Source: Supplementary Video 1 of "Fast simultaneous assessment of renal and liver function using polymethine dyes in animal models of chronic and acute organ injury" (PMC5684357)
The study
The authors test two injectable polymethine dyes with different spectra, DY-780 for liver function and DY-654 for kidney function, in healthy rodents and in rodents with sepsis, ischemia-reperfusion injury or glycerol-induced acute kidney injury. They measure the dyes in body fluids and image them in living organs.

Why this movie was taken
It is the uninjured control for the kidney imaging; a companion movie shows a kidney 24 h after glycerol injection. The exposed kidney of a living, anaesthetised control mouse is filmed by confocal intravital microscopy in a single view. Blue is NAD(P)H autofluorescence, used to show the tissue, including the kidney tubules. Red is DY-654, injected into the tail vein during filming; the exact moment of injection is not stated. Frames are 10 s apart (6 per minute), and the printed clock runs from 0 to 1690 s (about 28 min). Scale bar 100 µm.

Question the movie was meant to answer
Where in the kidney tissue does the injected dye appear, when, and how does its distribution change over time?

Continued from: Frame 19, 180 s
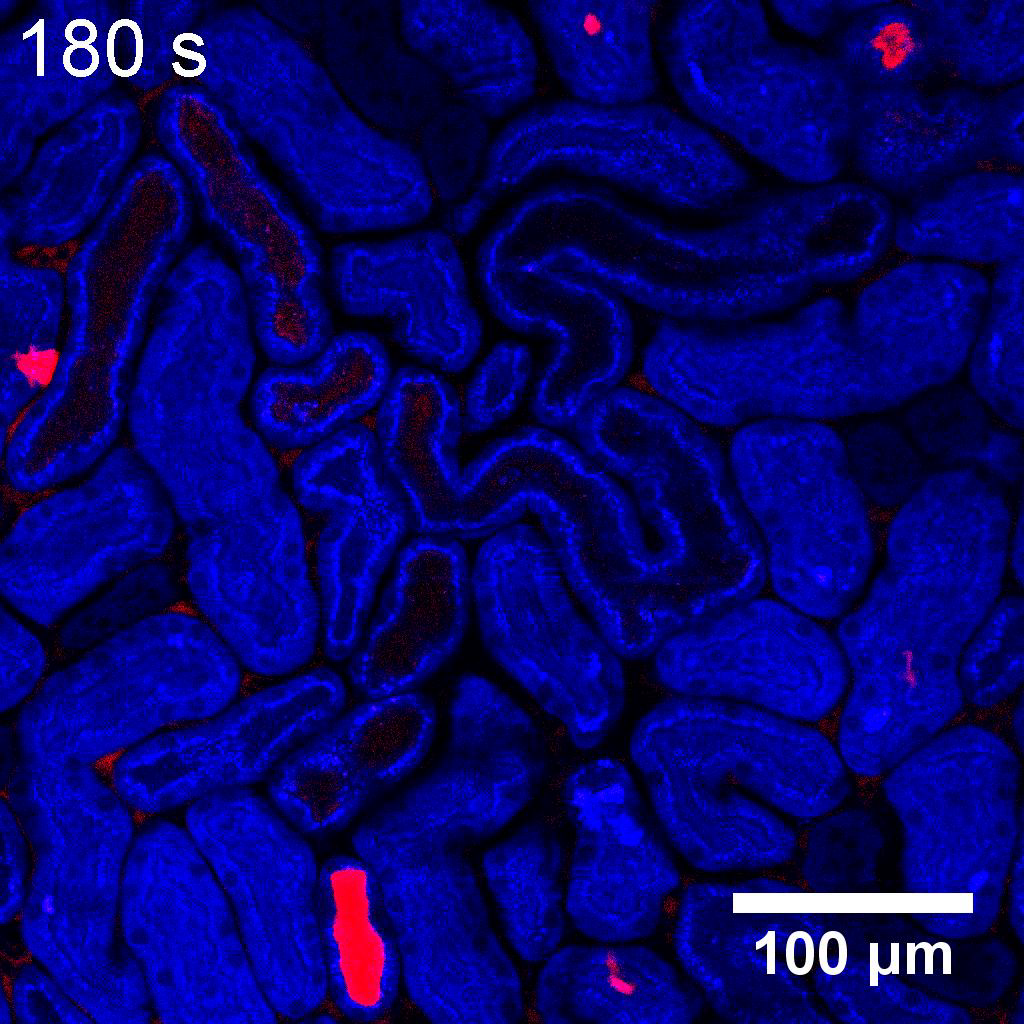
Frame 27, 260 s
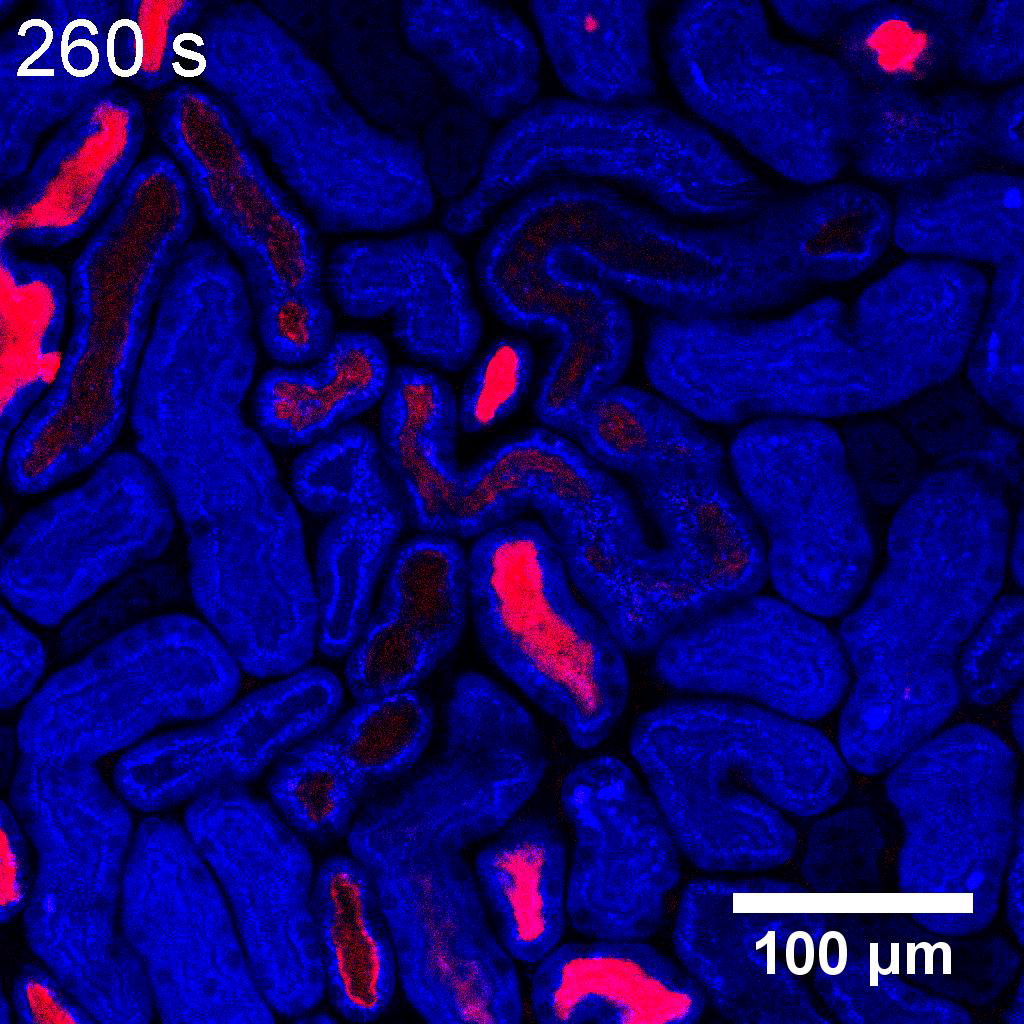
More tubules are opening and filling with concentrated DY-654, apparently as fluid moves in. The broad tubule below the hairpin, with only a line-like lumen at 190 s, holds a wide column of dye by 210 s; the left-hand tubules and a small central profile follow by 220 s, and two near the lower edge by 250 s. Several retained patches widen into columns while neighbouring outlines stay steady, which favours lumens distending over a focal shift. These fills persist, so this fluid moves more slowly than the earlier slim-tubule slugs, and staggered timing suggests nephrons release fluid independently.

The column near the lower edge, broad at 180 s, emptied within 10 s, leaving only a rim. Its broadening was therefore probably fluid arriving just before a flush, and my separation of the patches from flow no longer holds. The rim could be dye held at the apical surface.

Slim tubules, dimmest around 220 s, then receive a weaker second wave by 260 s. Peritubular dye has almost vanished, so the concentrated columns probably reflect earlier filtrate, concentrated by water reabsorption.

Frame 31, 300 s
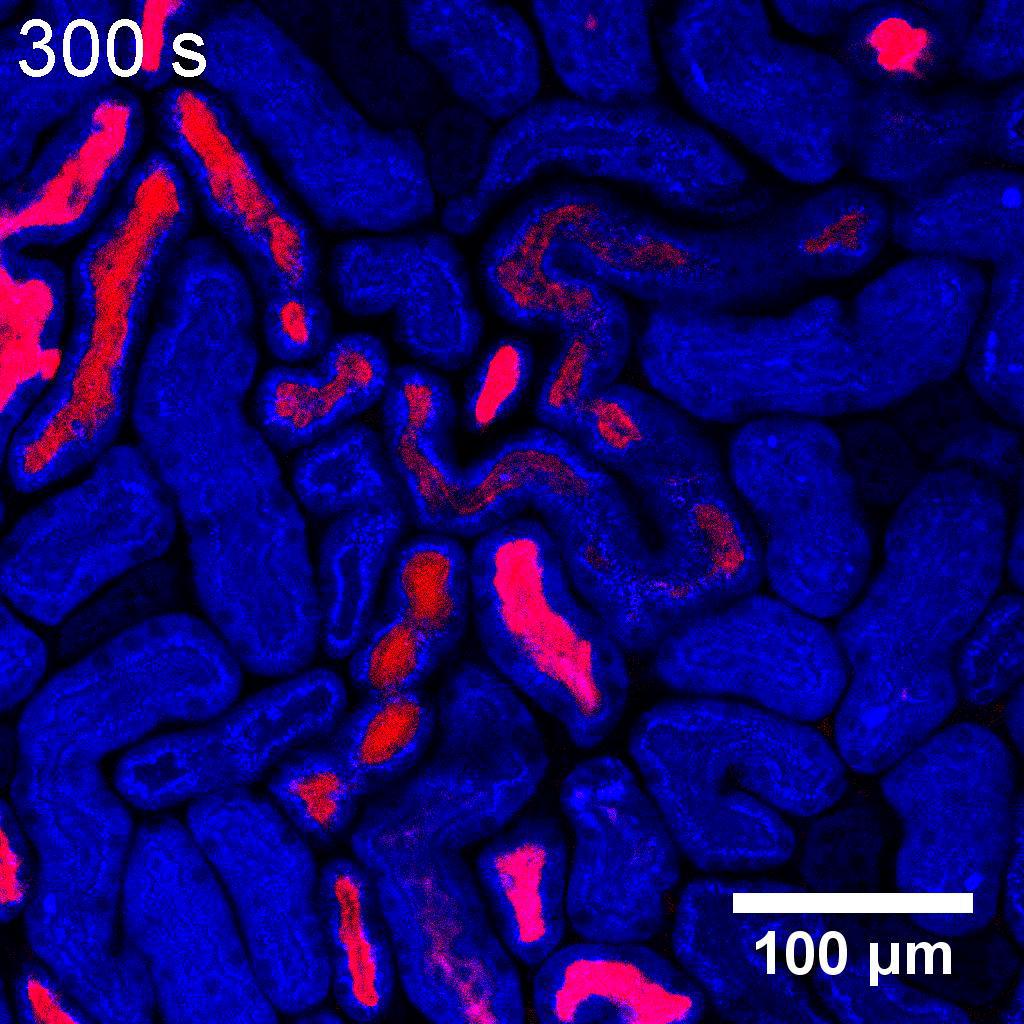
The slim tubules are narrowing around increasingly concentrated DY-654, probably because flow is slackening while water reabsorption continues. Over these 40 s the left long lumen loses width as its dye brightens steadily along its whole length. The profiles below the centre constrict into a string of bright ovals, and the lower-edge tubule that had kept only a dyed rim closes to a slender, filled column. Neighbouring outlines hold steady, so a focal shift is unlikely.

The gradual, near-uniform rise differs from the fast slugs at 150–180 s, and suggests concentration in place. Narrowing alone probably cannot account for so large a gain, so more concentrated fluid may also be arriving. What I called a second wave at 260 s may therefore be partly this concentrating phase.

The hairpin brightens only modestly and the small bent profile hardly changes, so tubules still differ. Two slim profiles remain dye-free, and the concentrated columns elsewhere persist. Faint wisps in a broad lower tubule could be luminal dye or early apical uptake.

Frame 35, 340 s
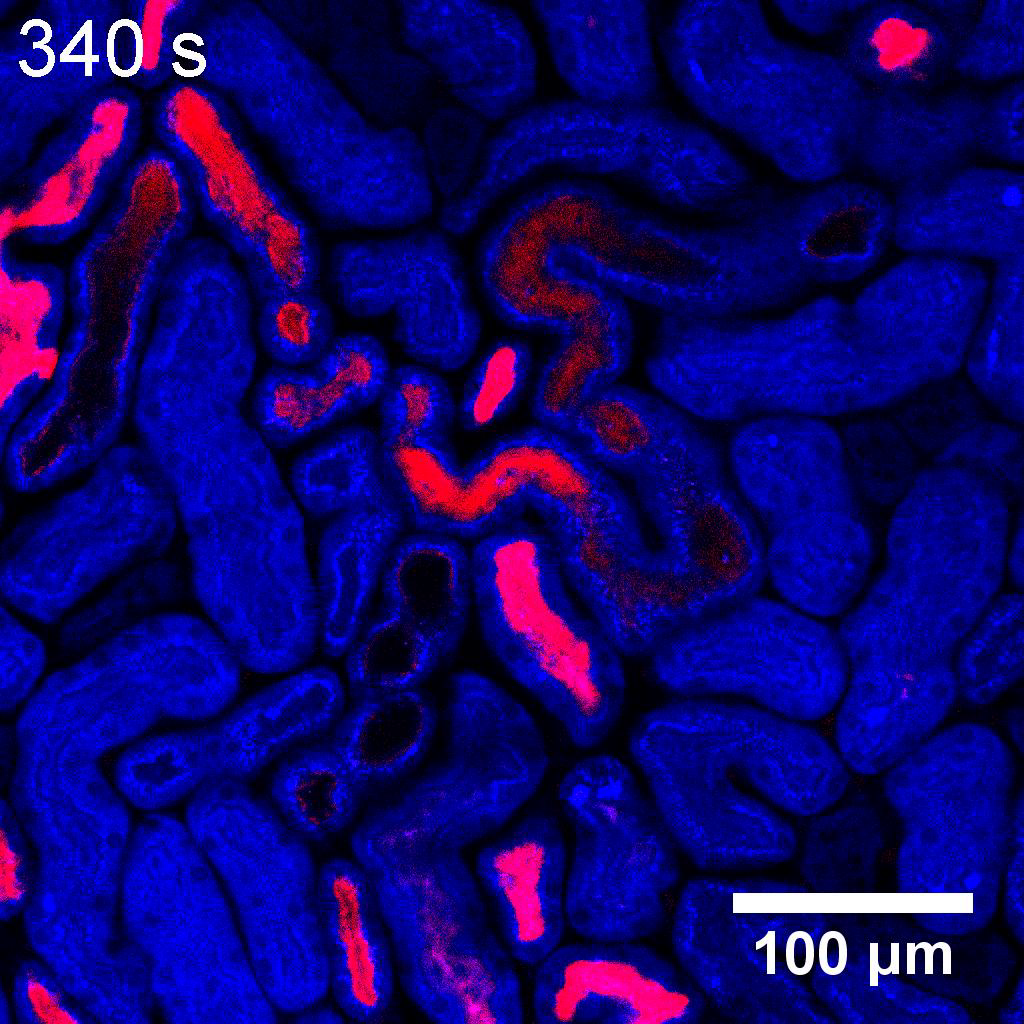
Several slim tubules release their stagnant, concentrated DY-654 together as flow returns. The columns stayed almost unchanged until 330 s. By 340 s the left long tubule and the string of ovals hold wide, nearly dye-free lumens, leaving only thin rims. Lumens that open as they clear suggest incoming fluid under pressure, and its low dye fits the cleared plasma.

The direction can now be guessed. The sinuous tubule above the hairpin is clear at its far end, dilute around its bend, and widened, and the loop between the two is dilute. The hairpin itself holds a dense slug with an abrupt edge. Clear fluid is probably pushing dye ahead of it toward the hairpin, if these stretches connect, as the same far end had also cleared while the hairpin filled at 160 s. The left tubule keeps dye only at its upper end, and the adjoining upper column widens, although line-by-line scanning could exaggerate that gradient.

The near-synchrony revises my view that nephrons release fluid independently: these may share one nephron or a common pressure change. The columns in broad tubules and the slender lower-edge column persist, so the flush is selective.

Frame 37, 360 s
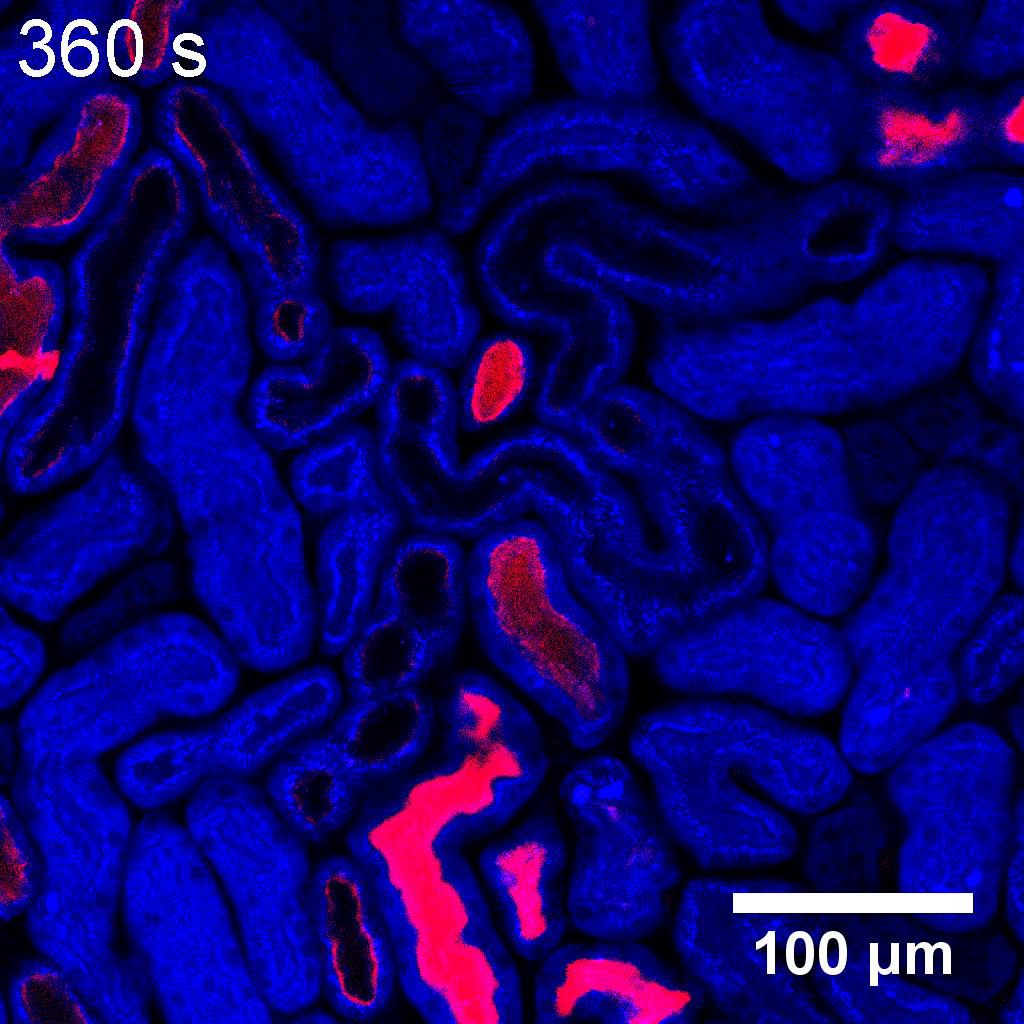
The flush has spread through the slim tubules and now reaches broader segments, so the selectivity I described at 340 s was partly a matter of timing. By 350 s dilute fluid has swept the hairpin, the sinuous segment and the upper columns. The slender lower-edge column widens as it fills at 350 s, then empties to a rim by 360 s, repeating its earlier cycle of filling before a flush. The left-hand and below-centre columns dim within open lumens, suggesting dilution by incoming fluid.

Meanwhile, the broad lower tubule, whose faint wisps now look luminal, opens by 360 s around a wide column of concentrated DY-654. With plasma dye nearly gone, this is probably stored fluid from upstream rather than fresh filtrate. Another patch appears at the upper right, while two lower-edge columns stay unchanged.

Thin rims persist in the flushed tubules for at least 10–20 s. Small solutes should diffuse across such lumens within about a second, which favours dye held at the apical surface over a slow-flowing layer.

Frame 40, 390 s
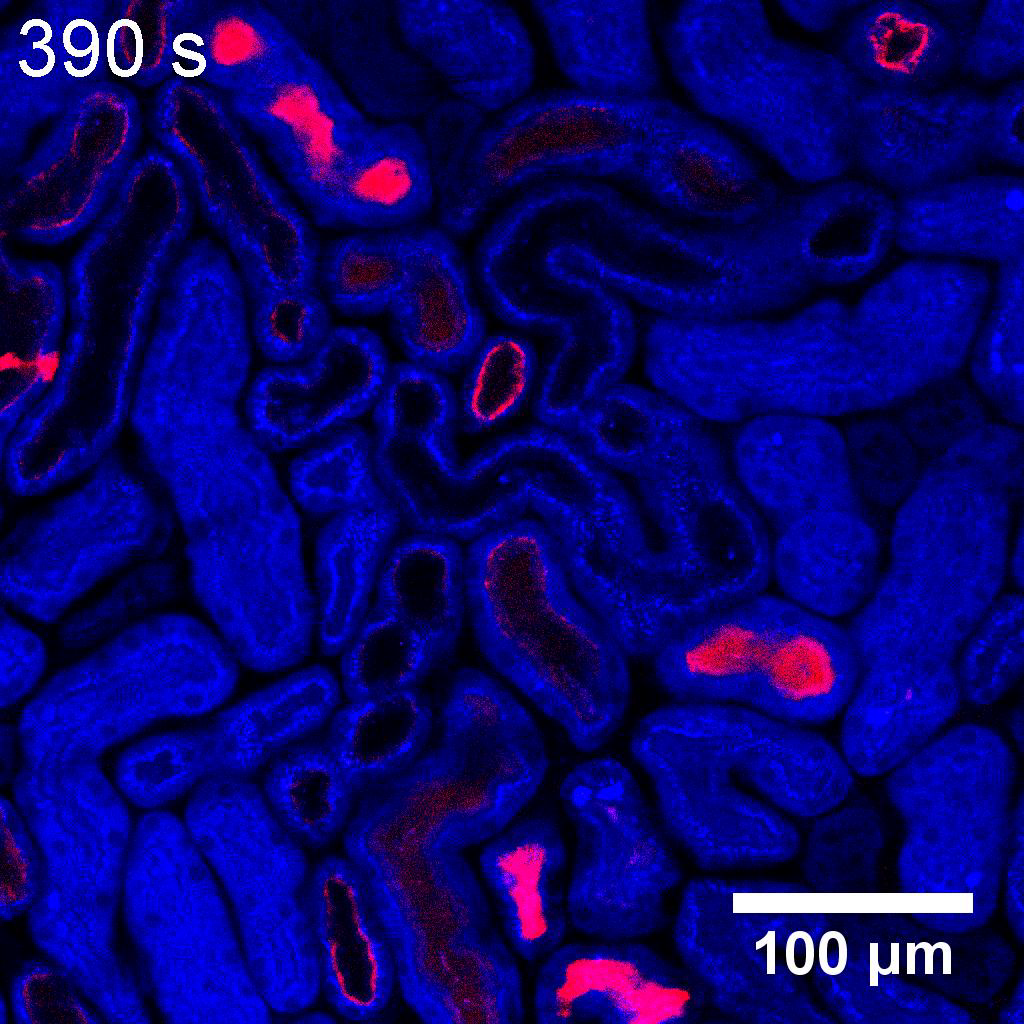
Fast-moving fluid is now carrying concentrated DY-654 through the broad tubules too, correcting my 260 s view that dye there moves only slowly. By 370 s the arched tubule above the hairpin and the broad one at the right have opened around dense columns. The arch is dilute by 380 s, as is the broad lower tubule that filled at 360 s; the right one dims by 390 s, just as a tubule at the upper left fills. With outlines steady and plasma dye low, these are probably stored slugs displaced by newer, dye-poor fluid.

The central oval and upper-right lumen empty by 370 s but keep bright rims for 20 s, supporting dye held at the apical surface. The arch and lower tubule instead retain a diffuse haze, so their apical surfaces may differ.

Most of these broad tubules receive dye after the slim granular ones, and clear after them. This order would fit slim early and broad late proximal segments, the broad ones being downstream, although separate nephrons with different timing would also explain it. Two lower-edge columns remain unflushed.

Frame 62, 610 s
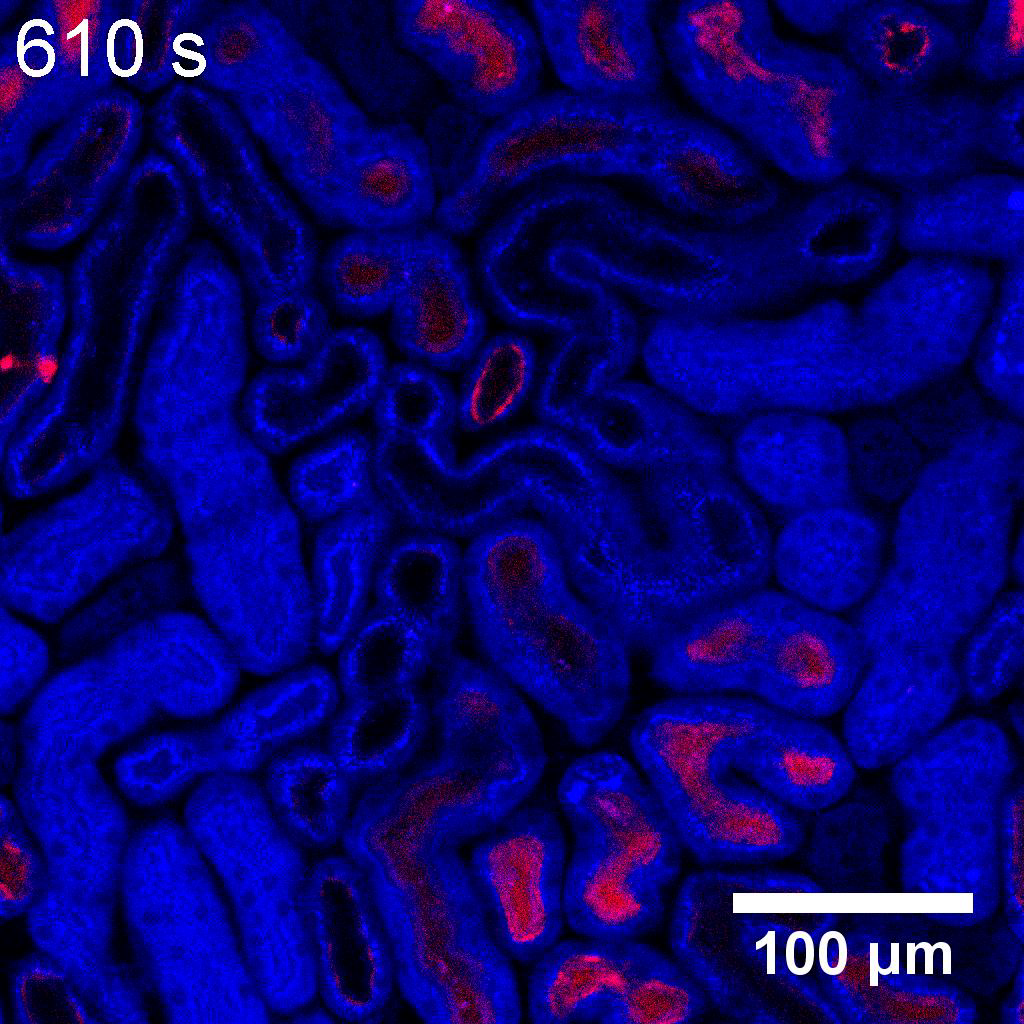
Nephrons in this patch are opening one by one: each broad tubule receives a dense slug of DY-654, then keeps an open, dilute lumen. By 430 s the bean-shaped tubule near the lower edge, one at the lower right and one at the upper right hold wide columns. One at the top follows at 440 s, dims within 20 s and refills by 500 s, and the U-shaped tubule at the right fills by 540 s. Most dim within about 30 s, probably as resumed filtration of dye-poor plasma pushes stored filtrate onward. Several long broad tubules still have line-like, dye-free lumens.

The two lower-edge columns I called unflushed have widened and dimmed by 460 s, so they were only late.

The haze left in several broad tubules waxes and wanes nearly in step: it returns around 480-500 s, is weakest around 560-590 s and is rising again by 610 s, while slim lumens stay open and dark. Changing flow past a remaining store of dye, with water reabsorption concentrating it when flow slackens, explains this better than steady binding to microvilli. The dark slim lumens would fit if they lie upstream and carry fresh filtrate, or belong to other nephrons. Rims in slender profiles are fading, so that binding seems reversible. No clear uptake into cell bodies appears.

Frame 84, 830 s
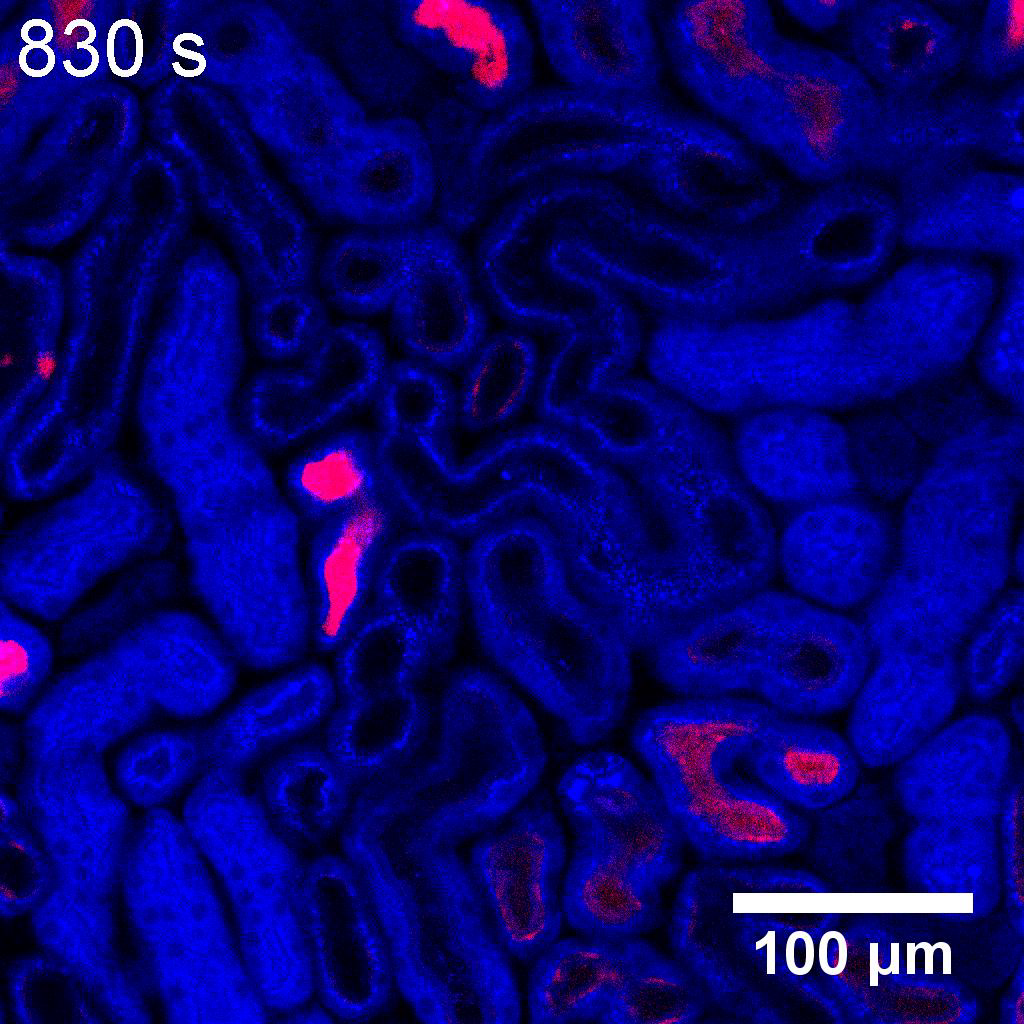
More closed nephron segments are receiving stored DY-654 while open ones fill with dilute dye and flush in step. The two slim profiles left of centre, dye-free with collapsed lumens until at least 720 s, fill at 740 and 750 s with some of the densest dye in the field, then widen by 830 s. A faint dyed link now reaches from the lower profile toward the upper, so they are probably one winding tubule. A tubule at the left edge filled earlier, by 720 s. Since plasma dye is long gone, this is probably old filtrate, concentrated by water reabsorption upstream and released late. Several long broad tubules stay closed.

The open broad tubules pass through two shared cycles. Their haze builds to a maximum near 640-670 s and again near 780-800 s, and each time most of it is gone within about 40 s. Slow gain and fast loss suggest slackening flow that lets residual dye accumulate and concentrate, followed by a flush. So quick a loss means that any brush-border retention must be weak and reversible. By 830 s the U-shaped tubule retains dye and one at the top is refilled by a dense column. Cell bodies still show no clear uptake.

